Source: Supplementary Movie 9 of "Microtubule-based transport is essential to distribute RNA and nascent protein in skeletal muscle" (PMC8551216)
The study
The authors ask how RNAs are distributed in the large, multinucleated cells of skeletal muscle. They image fixed mouse muscle fibres and track single RNA particles in live C2C12 myotubes (mouse muscle cells differentiated in culture).

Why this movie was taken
It is the long recording, complementing faster movies of 2 min or less. No drug treatment is mentioned for it. Myotubes express an inducible Kdm5b reporter RNA carrying MS2 hairpins, bound by MS2 coat protein-HaloTag and stained with JF646. Widefield, 100x; 1 s exposures every 15 s for about 50 min. Contrast appears inverted, so labelled RNA particles are small dark spots; the paper does not name the large black areas. Top: the recording; bottom: the same with RNA trajectories in colour. Five myotubes are listed, apparently shown one after another, so the clock (min:s) probably restarts. Each is rotated so its long axis is horizontal. Scale bar 2 µm.

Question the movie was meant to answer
Over tens of minutes, do individual RNA particles change position, and if so, how far and in what manner?

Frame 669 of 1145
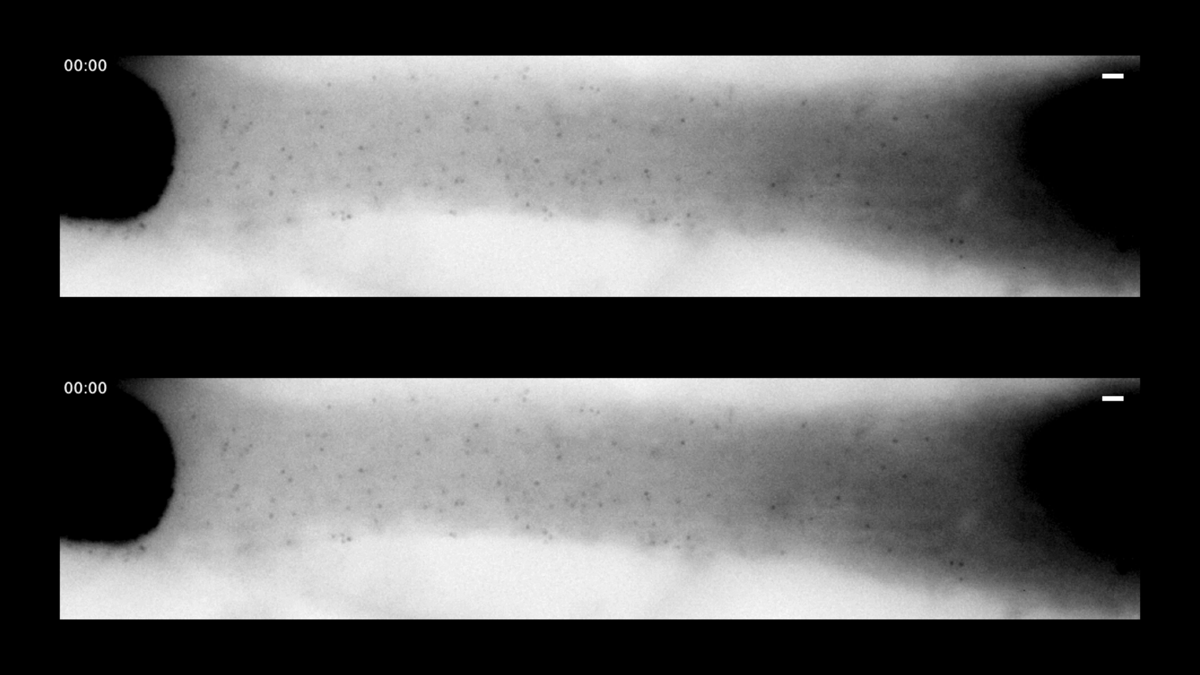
The myotube is a syncytium, formed by fusion of muscle precursor cells, in which many nuclei share one long cytoplasm. Each nucleus exports mRNAs as RNA-protein particles, which must spread through a crowded interior of filaments and membranes by diffusion, by motor transport along microtubules, or by both. Here the cell has been induced to make a Kdm5b reporter RNA, whose MS2 hairpins gather coat protein-HaloTag into a visible spot. The recording asks whether these particles travel, and how, over tens of minutes.

At time zero, reporter particles already populate the cytoplasm, so transcription and export began before filming. They lie along most of a roughly 80 µm stretch between two intensely labelled bodies, which are probably nuclei holding excess coat protein, as is common when that protein carries a nuclear localization signal. Particles occur far from either body and along the cell margins, singly and in small groups, without obvious crowding beside the presumed nuclei. The diffuse label is probably unbound coat protein; its rise toward one end may reflect thicker cytoplasm or out-of-focus nuclear signal, which could hide particles there. The spread suggests that RNA can disperse, but a single frame cannot reveal mobility. A 1 s exposure also favours slow particles, because fast ones blur.

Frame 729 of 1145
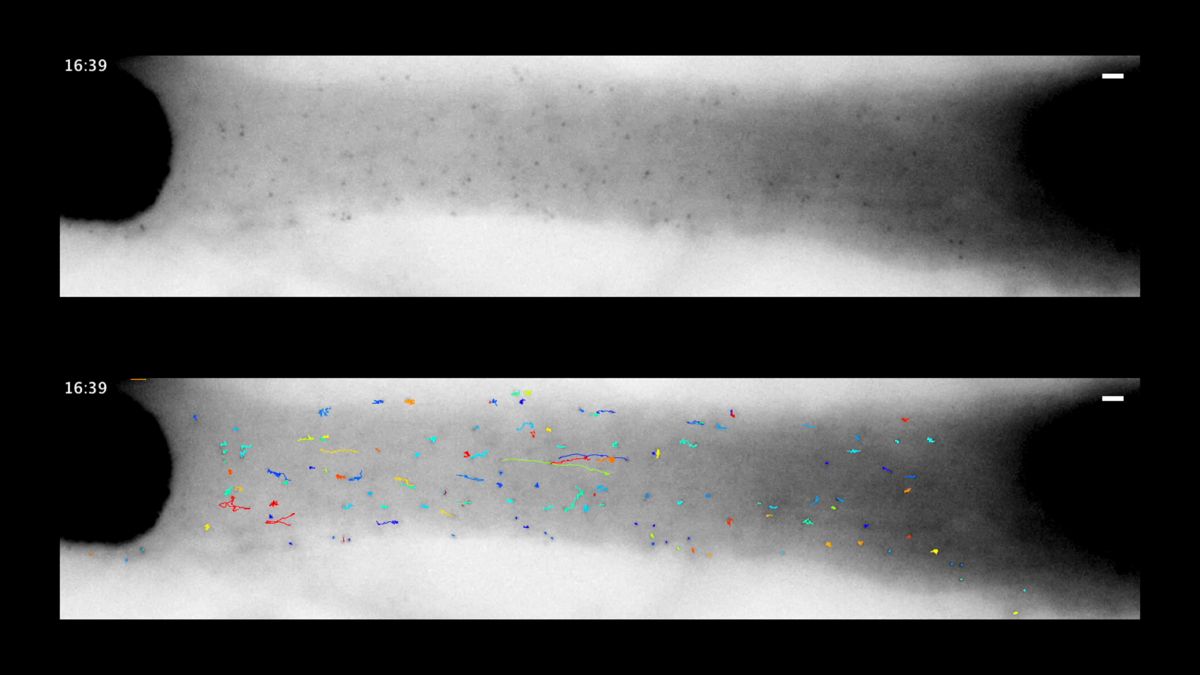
Most reporter RNAs in this myotube stay close to where they were, while a minority travel several micrometres, mainly along the cell's length. Over nearly 17 min, most trajectories remain within about 1 µm. A small group of particles at the lower margin hardly moves at all, so these are probably RNAs tethered or caged by the dense cytoplasm, though spots of stuck label would look the same. The nearly still margin and presumed nuclei argue against whole-cell drift as the cause of the longer paths.

Near the middle, one RNA has already covered about 2-3 µm within 3 min. Another sits almost still for about 8 min, then leaves and glides steadily some 10 µm by 16:39, the longest path so far, beside two shorter, nearly parallel ones. No spot remains at its starting place, so this looks like a true release from rest. Microtubules are known to extend lengthwise through multinucleated muscle cells (PMC9917663), so motor transport is a plausible cause, but diffusion channelled between longitudinal filaments could also do this, and 15 s sampling cannot resolve individual motor runs. Near the left presumed nucleus, looping paths of about 3 µm look more like random wandering. Tracks may be fragments, so total travel could be underestimated.

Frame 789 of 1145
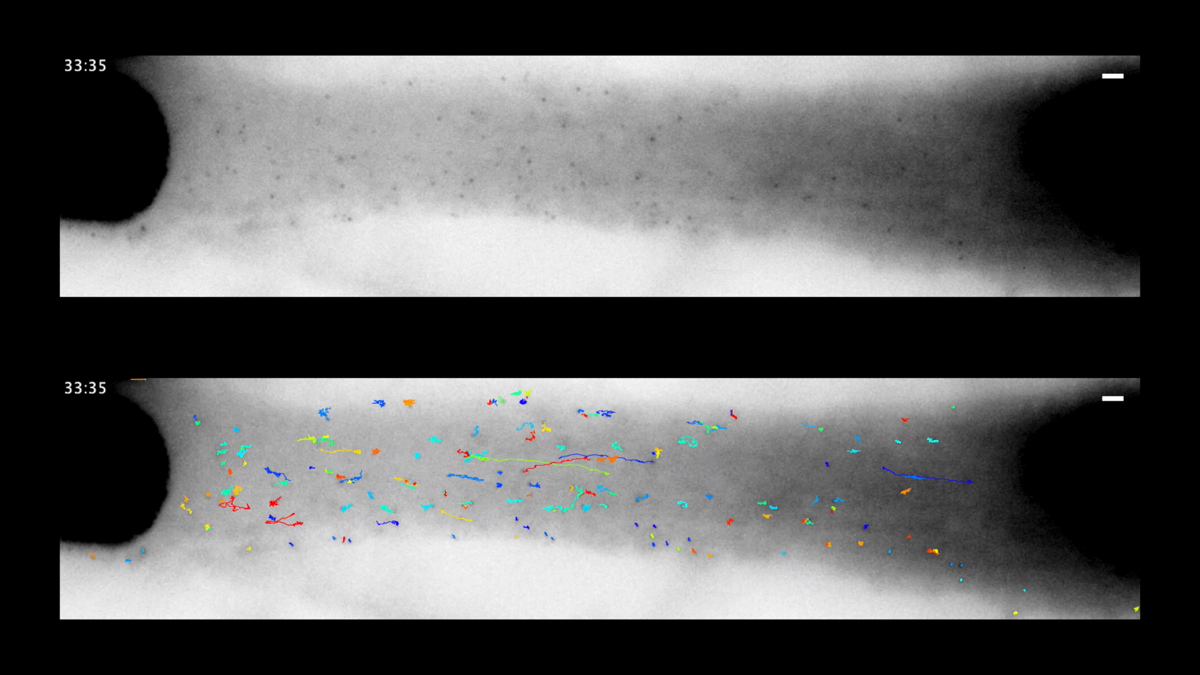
Reporter RNAs continue to split into a confined majority and a few long-range travellers, and the travellers move both ways along the myotube. In the middle, the longest path gains a further 3 µm in the same direction by about 22 min, reaching 13-14 µm; its particle then turns back by about 1.5 µm and slows. Its neighbours each gain 2-3 µm, one the same way and one the opposite way, which argues against bulk cytoplasmic flow. Near the right presumed nucleus, a particle that had kept within about 1.5 µm for some 20 min leaves and glides about 7 µm toward that nucleus by 29:40, then stops. On the way it passes an RNA that barely moves, so flow cannot easily explain it, and confinement can evidently end late.

Stillness followed by steady lengthwise travel and arrest fits motor engagement with lengthwise microtubules. However, the average rates of about 0.01-0.02 µm/s are far below typical motor speeds, so slow diffusion along longitudinal channels remains possible. No comparable crosswise path appears. Particles at the lower margin still hold their places after 34 min, sharing only a slight common drift of about 0.2 µm.

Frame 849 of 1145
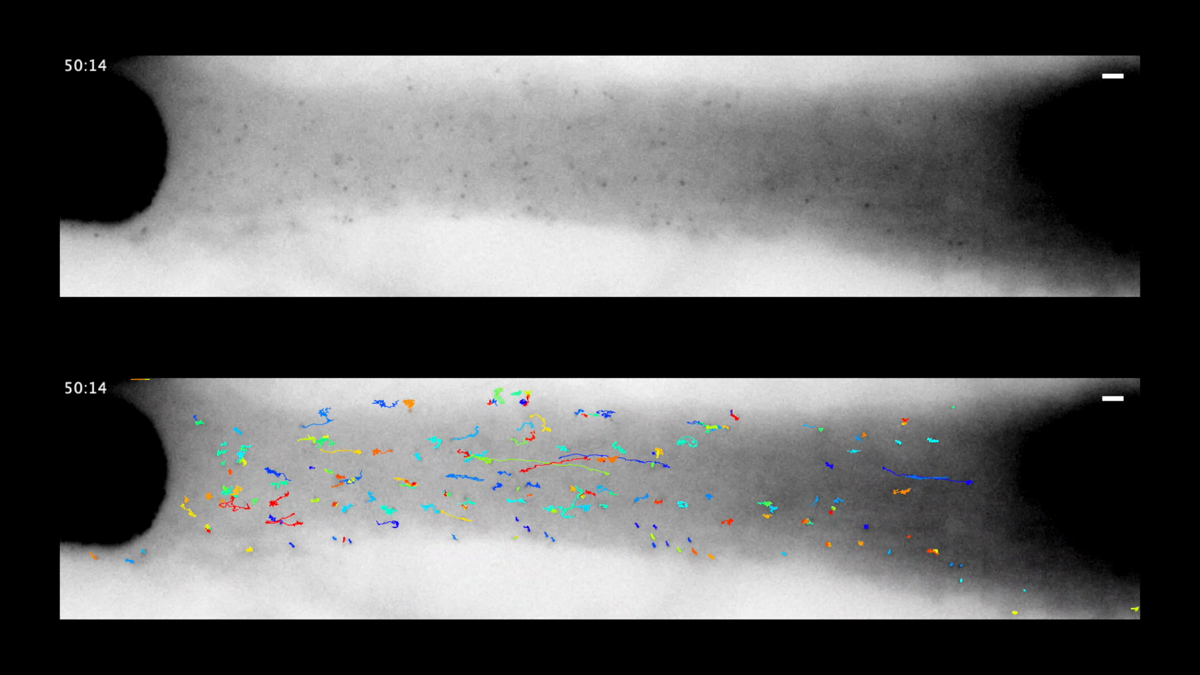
More confined reporter RNAs become mobile late in the recording, so confinement again looks like a reversible state rather than a fixed property of one RNA class. Near the upper margin, one particle keeps to a patch about 1 µm wide until roughly 39 min. It then leaves and, by 50:14, has moved about 3 µm, first sideways and then lengthwise toward the left presumed nucleus, with its fastest progress at 44-47 min and a pause after that. Closer to the middle, a second RNA stays nearly still until about 44 min, then moves about 2 µm the same way. Two neighbouring RNAs move 1-2 µm the opposite way, which again argues against bulk flow.

Release from a tether, escape through a gap in the cytoskeletal mesh or brief motor engagement could each cause this switch; the spots can be followed without a break through it, so a tracking error is unlikely. Meanwhile, the longest central path gains less than 1 µm and the one near the right presumed nucleus gains nothing. Both spots remain visible, so those RNAs have paused. The RNA passed earlier near the right presumed nucleus now creeps about 2 µm the same way. Particles along the lower margin stay in place to 50:14.

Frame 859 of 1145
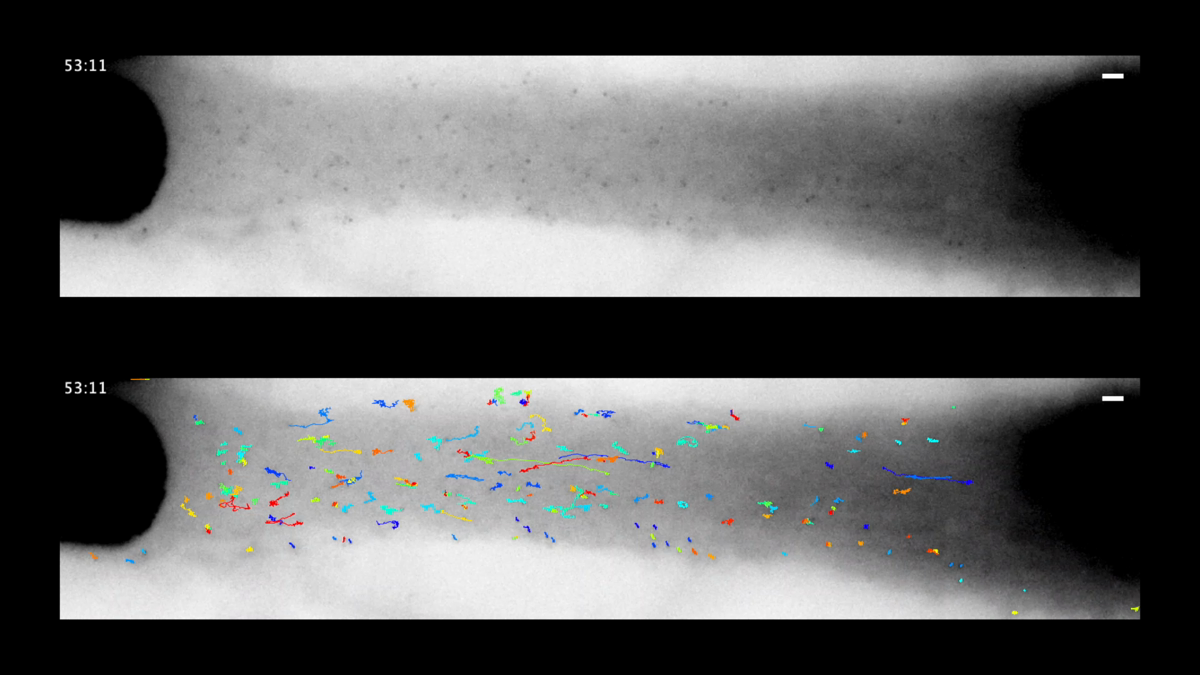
Most reporter RNAs stay put over these 3 min, and the movement there is belongs to RNAs that had already travelled. The particle near the upper margin that left its patch after about 39 min resumes after a pause and advances steadily by another 1.2 µm or so toward the left presumed nucleus. Keeping its direction after a pause fits repeated engagement with a lengthwise track, perhaps a microtubule. A single short step cannot exclude chance diffusion along a channel.

In the middle, one of the shorter travellers slips back about 1.4 µm along its own path, within about 2 min, after resting for some 20 min. The longest central path and the one near the right presumed nucleus gain nothing, and a close pair of particles near the lower margin on that side stays in place. Long displacements therefore seem to build up from occasional steps separated by long waits, and some steps undo earlier ones.

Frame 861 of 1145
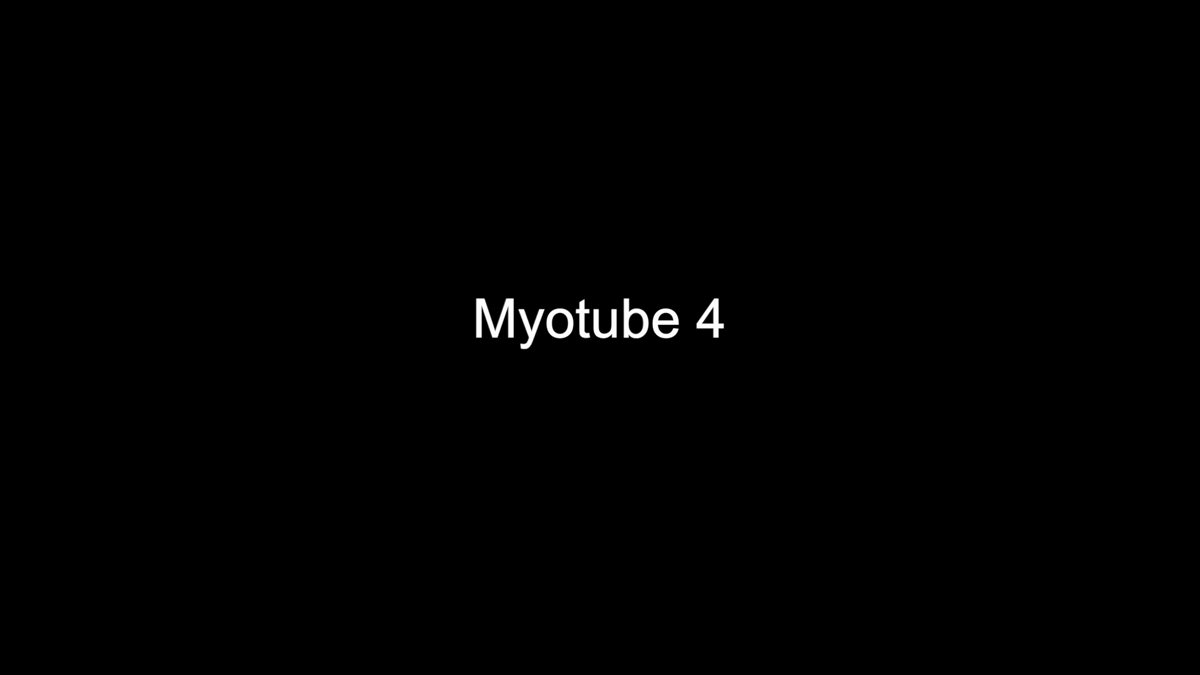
No biology unfolds in this interval: the recording of the third myotube ends at 53:11 and a title card introduces the fourth, so the next particles belong to a different cell and cannot be linked to these RNAs.

The completed tracks show most reporter RNAs confined to about 1-2 µm over nearly an hour. A few cover roughly 7-14 µm, nearly all along the cell's length. This is anisotropic, heterogeneous movement, probably from occasional motor runs or diffusion channelled between longitudinal filaments. Several travellers rested for minutes to tens of minutes before they left, so confinement was reversible for at least some RNAs.

The spots along the lower margin moved together by only about 0.3 µm over the recording. Slight drift of fixed spots explains that, so they may be tethered RNAs or label stuck to the substrate. Such drift is far too small to explain the long paths.

Myotube 4 will test whether a lengthwise-moving minority recurs in another cell.

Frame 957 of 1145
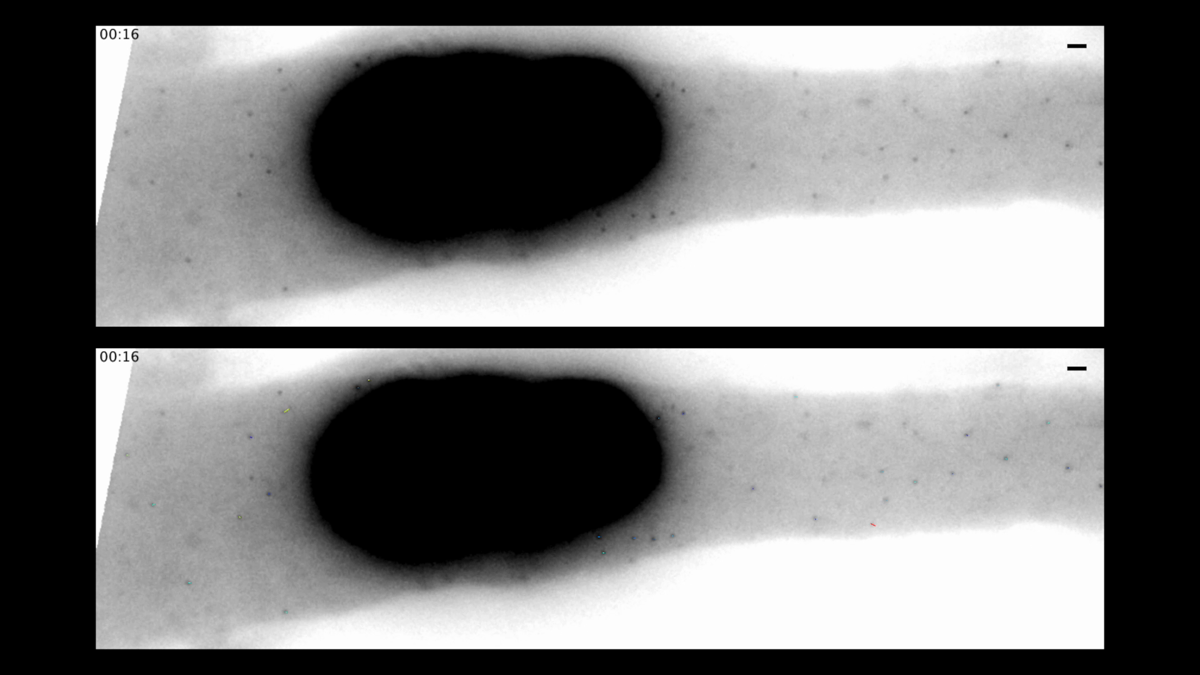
In this fourth myotube, reporter RNAs have already spread well away from the nearest presumed nuclear source before tracking begins. Export and dispersal therefore preceded filming, as in the previous cell. Single particles lie on both sides of one intensely labelled body and continue to the edge of the view, about 45 µm away on the narrower side. A few spots sit close to the body's tapering end, but glare could hide others, and nuclei outside the view could supply the distant ones.

The body is about 37 by 20 µm, large for one C2C12 nucleus. It is probably several clustered nuclei full of coat protein, enlarged by saturation and blur.

At 00:16, the first tracks are mostly dots, with the longest near 0.6 µm, too little to separate confinement from transport. This is a different cell from the one before, so its RNAs cannot be linked to earlier ones.

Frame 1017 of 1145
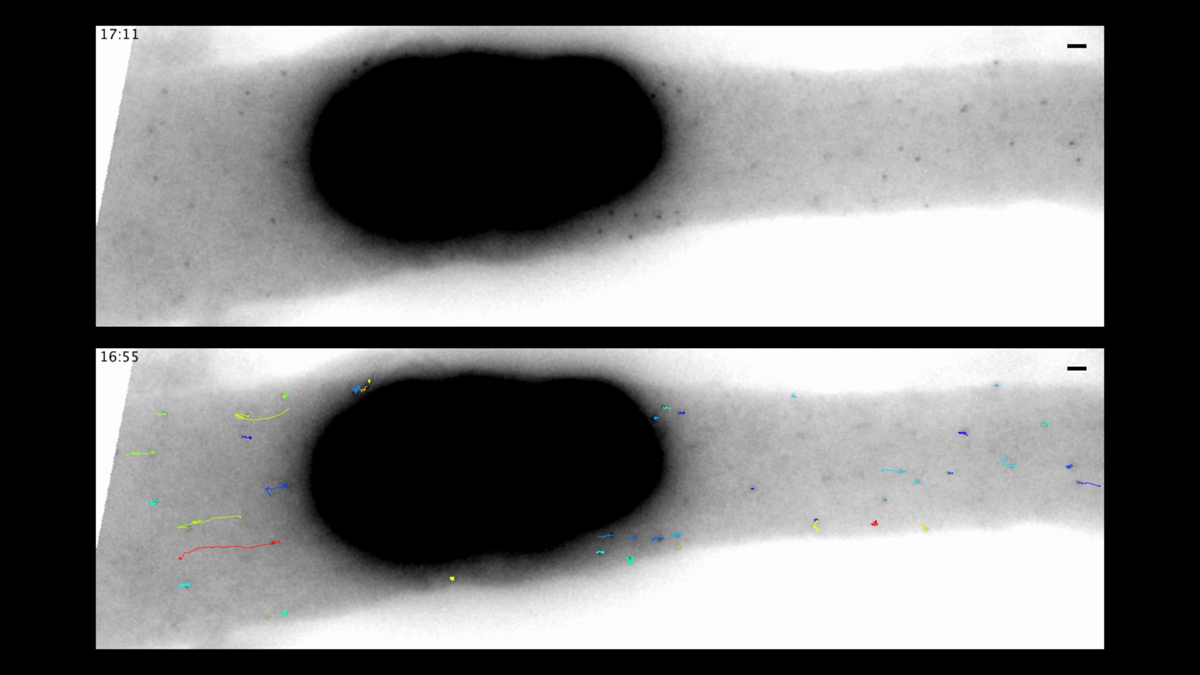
A lengthwise-moving minority recurs in this cell, and its RNAs switch abruptly between directed travel and near-arrest. Beside the presumed nuclear cluster, on its left, two reporter particles each move about 5 µm away from it in the first 3 min, then nearly stop; the lower one adds about 1.5 µm more after 11:33. Between 05:54 and 11:33 a third RNA, only a few micrometres from that path, covers about 10 µm toward the cluster, then barely moves. Its spot is still visible at the track's end, so this is a real pause.

Opposite travel along adjacent paths argues against flow. Free diffusion could produce these distances, but not easily such straight progress followed by minutes of stillness. Intermittent motor transport on lengthwise microtubules, probably of mixed polarity or using opposing motors, fits better, though anchoring after channelled diffusion remains possible.

Most RNAs on the other side stay within 1-2 µm, including those near the cluster's tapering end.

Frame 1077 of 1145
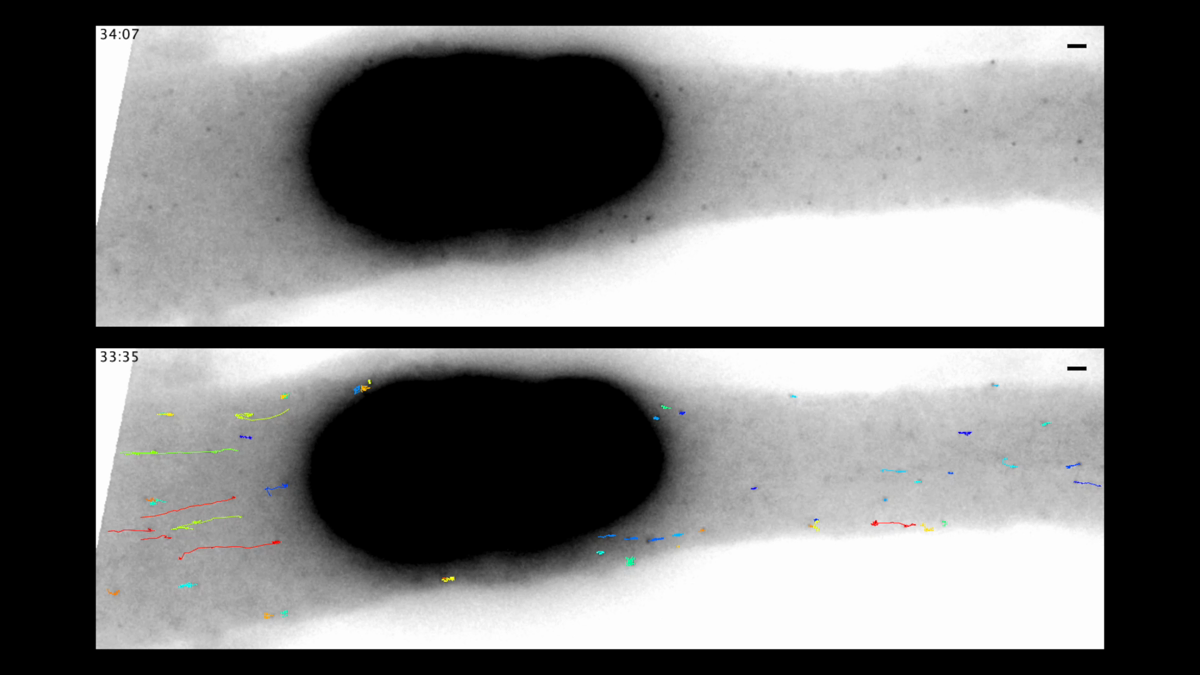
Directed runs continue in this myotube while resting RNAs beside them stay put. Left of the presumed nuclear cluster, one RNA enters from the edge of the view at about 18:30 and glides some 12 µm toward the cluster by 26 min, at roughly 0.03 µm/s, then wanders back about 3 µm. It passes close beside an RNA that has kept within about 2-3 µm since early in the recording and does not follow it, although the drawn track joins the two into one path. Nearby, a newly tracked RNA covers nearly 10 µm the same way, mostly between 25 and 31 min, and two others advance about 3-5 µm. Beyond the cluster, a margin particle that had rested for about 21 min moves nearly 4 µm away from it by 27 min and settles about 3 µm out, so confinement again looks reversible.

These runs share one direction along the cell, so slow flow deserves consideration. However, the passed RNA stays behind, another resident nearby creeps about 2 µm the opposite way, and the RNA that arrested earlier beside the cluster remains close to its position. Selective, intermittent motor engagement, probably on lengthwise microtubules, fits better. Since runs in this cell lead both toward and away from the cluster, they show no consistent targeting to nuclei.

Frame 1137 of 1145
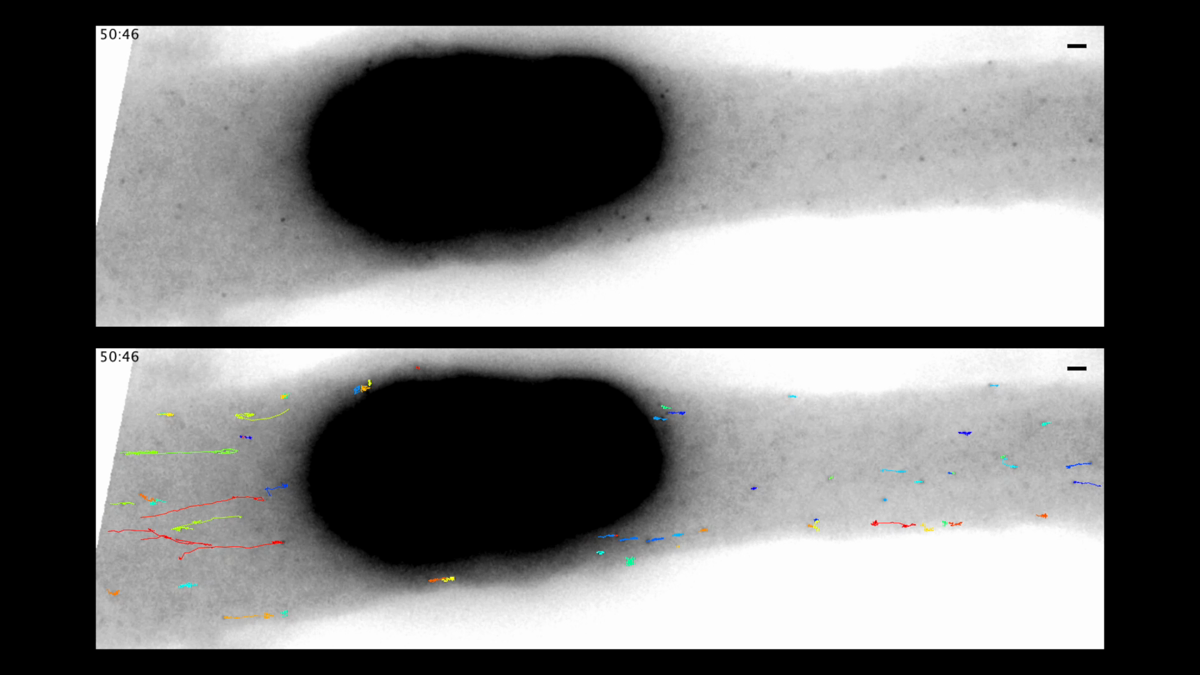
Lengthwise travel continues into the last third of this recording and again runs both ways, which weakens the slow-flow explanation considered earlier. Left of the presumed nuclear cluster, one reporter RNA gains about 3 µm toward the cluster by 40 min and then stops. Another, lower down, advances about 4-5 µm the same way between 40 and 45 min; its spot is then lost, and later track segments overlap its path. Near the lower margin, a previously confined particle leaves at about 35 min and ends about 5 µm farther from the cluster. The resting RNA that a traveller had passed earlier also moves about 3 µm away from the cluster between 41 and 51 min. The RNA that had crossed much of the view now loops over the last 2-3 µm of its path.

Converging paths left of the cluster could mean that RNAs share a lengthwise microtubule bundle, though the tracker may confuse spots where they meet. Reversal fits opposing motors or channelled diffusion. On the other side, most RNAs stay within 1-2 µm, and those by the tapering end have only shuffled lengthwise by about 2 µm or less after 50 min. Selective, intermittent mobility therefore recurs in both cells.

